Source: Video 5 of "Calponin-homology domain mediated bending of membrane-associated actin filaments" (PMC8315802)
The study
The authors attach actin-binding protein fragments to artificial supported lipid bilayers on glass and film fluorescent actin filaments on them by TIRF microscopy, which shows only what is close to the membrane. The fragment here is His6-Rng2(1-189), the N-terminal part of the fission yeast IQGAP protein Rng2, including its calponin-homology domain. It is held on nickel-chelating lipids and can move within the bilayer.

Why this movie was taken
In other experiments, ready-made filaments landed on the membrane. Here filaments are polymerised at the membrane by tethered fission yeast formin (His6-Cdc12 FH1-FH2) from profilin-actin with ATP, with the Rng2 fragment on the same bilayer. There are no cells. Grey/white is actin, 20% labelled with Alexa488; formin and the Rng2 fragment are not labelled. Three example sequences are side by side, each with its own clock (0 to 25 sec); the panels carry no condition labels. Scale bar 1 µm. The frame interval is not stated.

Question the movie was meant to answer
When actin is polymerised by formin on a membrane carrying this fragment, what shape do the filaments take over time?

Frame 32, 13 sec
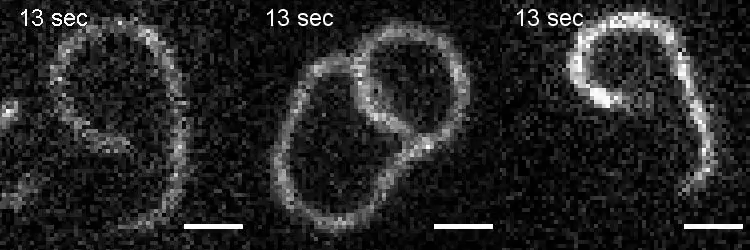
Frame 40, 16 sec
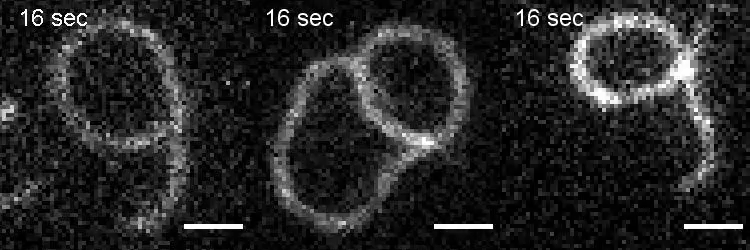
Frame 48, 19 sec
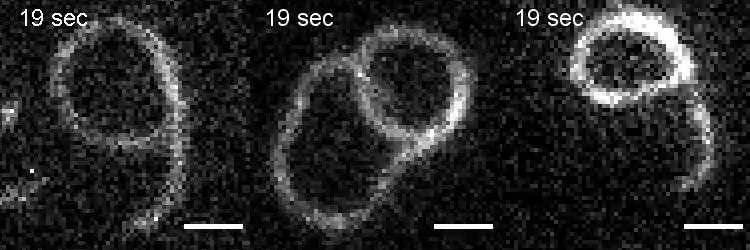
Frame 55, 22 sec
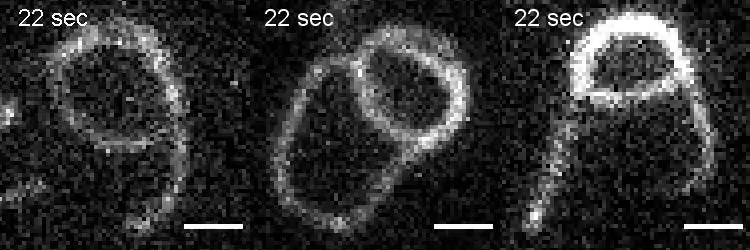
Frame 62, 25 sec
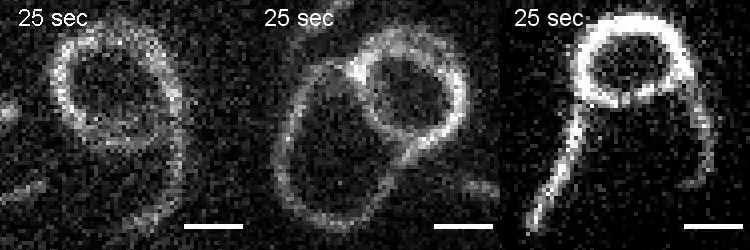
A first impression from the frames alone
The filament does not stop at a closed ring but winds a second turn onto its own first turn. Frames: after closure the brighter stretch lengthens counterclockwise from the junction in all three rings, covering much of a second turn by 25 s while ring size hardly changes. Inference: because one filament probably coils on itself, neighbouring strands should be parallel, giving a ring of single polarity rather than mixed polarity. Either each strand is bent independently to the same radius, or the first turn guides the second through lateral links. Myosin would be expected to move along or rotate such a unipolar ring more readily than to contract it.

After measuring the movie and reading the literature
Actin rings wind on into a second turn
In three of three examples the actin signal carries on past the closed ring and adds a second turn, on or just inside the first, which the source paper already reports as an inward spiral.

Three things are untested here and cannot be tested in this movie: that one filament makes both turns, that the strands run parallel, and what steers the second turn. No ends are marked.

What is seen is solid. In 3 of 3 examples a brighter stretch starts at the junction after closure and lengthens counterclockwise. It is a moving front, at 0.38-0.70 um/s against 0.33-0.55 um/s for the first turn. Uncovered filament in the same frames does not brighten, so this is not gain or focus.

The reader's wording needs narrowing. In 1 of 3, the middle example, the second turn is visibly inside the first, not on it. In the other two my inward shifts are not clearly above the spread on uncovered arc. The one clear case argues against lateral links guiding the whole turn, as does the cited absence of bundling by the matching IQGAP1 piece; reported bundling by the His-tagged fragment argues the other way.

Plain landing filaments in videos 2 and 6 also wind more than once, although my fits to their second fronts failed.

The paper already reports this. It describes a second ring inside the first, says formin-made filaments do likewise, and proposes an inward spiral. Figure 3 supplement 4B plots what appears to be this middle example. The myosin prediction is half right: 34 of 36 rings rotate counterclockwise, but rings also contract, and the authors explain that with the spiral.

One point I did not find discussed is speed. The fronts equal about 120-260 subunits per second; another study measured about 10-20 for Cdc12, at an actin concentration I could not find. The middle filament lengthens at both ends at once. And if filaments bend anticlockwise from the plus end, 14 of 14 in the paper, a counterclockwise front moves away from the formin end in 3 of 3. These suggest already grown filament being laid on the membrane. Against this, the first fronts of plain landing filaments are faster, 0.79 and 1.68 um/s, and the clock is unverified.

My first draft claimed a pause at the crossing in all three. The added measurement supports a delay in 2 of 3 and none in the right example, so I do not claim it.

Verdict: real, and already in the source paper.

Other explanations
(1) Separate filament adds the second strand: about 12%. For: no end marks, delay in 2 of 3. Against: same start point and direction in 3 of 3.
(2) Gain, focus or fluorophore change: under 2%. Against: a moving front, with uncovered filament in the same frames not brightening.
(3) The visible fronts are already-made filament being laid onto the membrane, not a growing tip; compatible with the spiral: about 75%. For: 0.33-0.70 um/s is about 120-260 subunits/s (370 per um, established), against about 10-20 subunits/s for Cdc12 in another study. The middle filament extends at both ends together from about 1 to 5 s, left arm 0.51 um/s (1 of 3). By the paper's 14/14 rule a front that advances counterclockwise moves away from the plus end, so in 3 of 3 the ring-making front would not be the formin-bound end (inference). A straight strand of about 2 um appears within about a second in the right example, though it could be another filament. Against: first fronts of plain landing filaments are faster, 0.79 um/s (video 2) and 1.68 um/s (video 6 left); the actin concentration behind the Cdc12 rate was not found; the clock is unverified.
(4) The delay is a true stall at the self-crossing: about 25%. Against: absent in 1 of 3. Haze outside the right example's junction suggests free filament above the membrane but lies near a bright ring.

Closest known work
PMC8315802 (opened; the nearest): same finding, apparently the same middle example, and the myosin consequence. Left over here: front speeds, two-ended extension in 1 of 3, delay in 2 of 3.
PMC10111394 (opened, keyword passages): review reprinting formin + curly bending; no spiral seen in the passages returned.
PMC9610768 (opened, keyword passages): Rng2CHD distorts filaments in solution; His-tag and bundling; no membrane spiral in the passages returned.
PMC5614989 (opened, keyword passages): Cdc12 at about 10-20 subunits/s; speed comparison only.
PMC6867828 (opened, keyword passages): limits on profilin-actin growth; background.
PMC8319318 (abstract only): anillin constricts rings by increasing overlap of bundled filaments; different mechanism.

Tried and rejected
Angular kymograph with wrong ring centres (redone in 22 and 27). Skeleton lengths for early extension (the scale bar was included); replaced by an arm kymograph. Haze regions for the left and middle examples uninformative. 'A pause of 3-5 s in 3 of 3' from my first draft: withdrawn after a check. 'Inward shift in all three': narrowed to 1 of 3. Second-front speeds in videos 2 and 6: fits failed, so no speed or pause comparison with those second turns is made; 81 of 122 video 2 frames are repeats. Actin concentration of the Cdc12 study: not found.

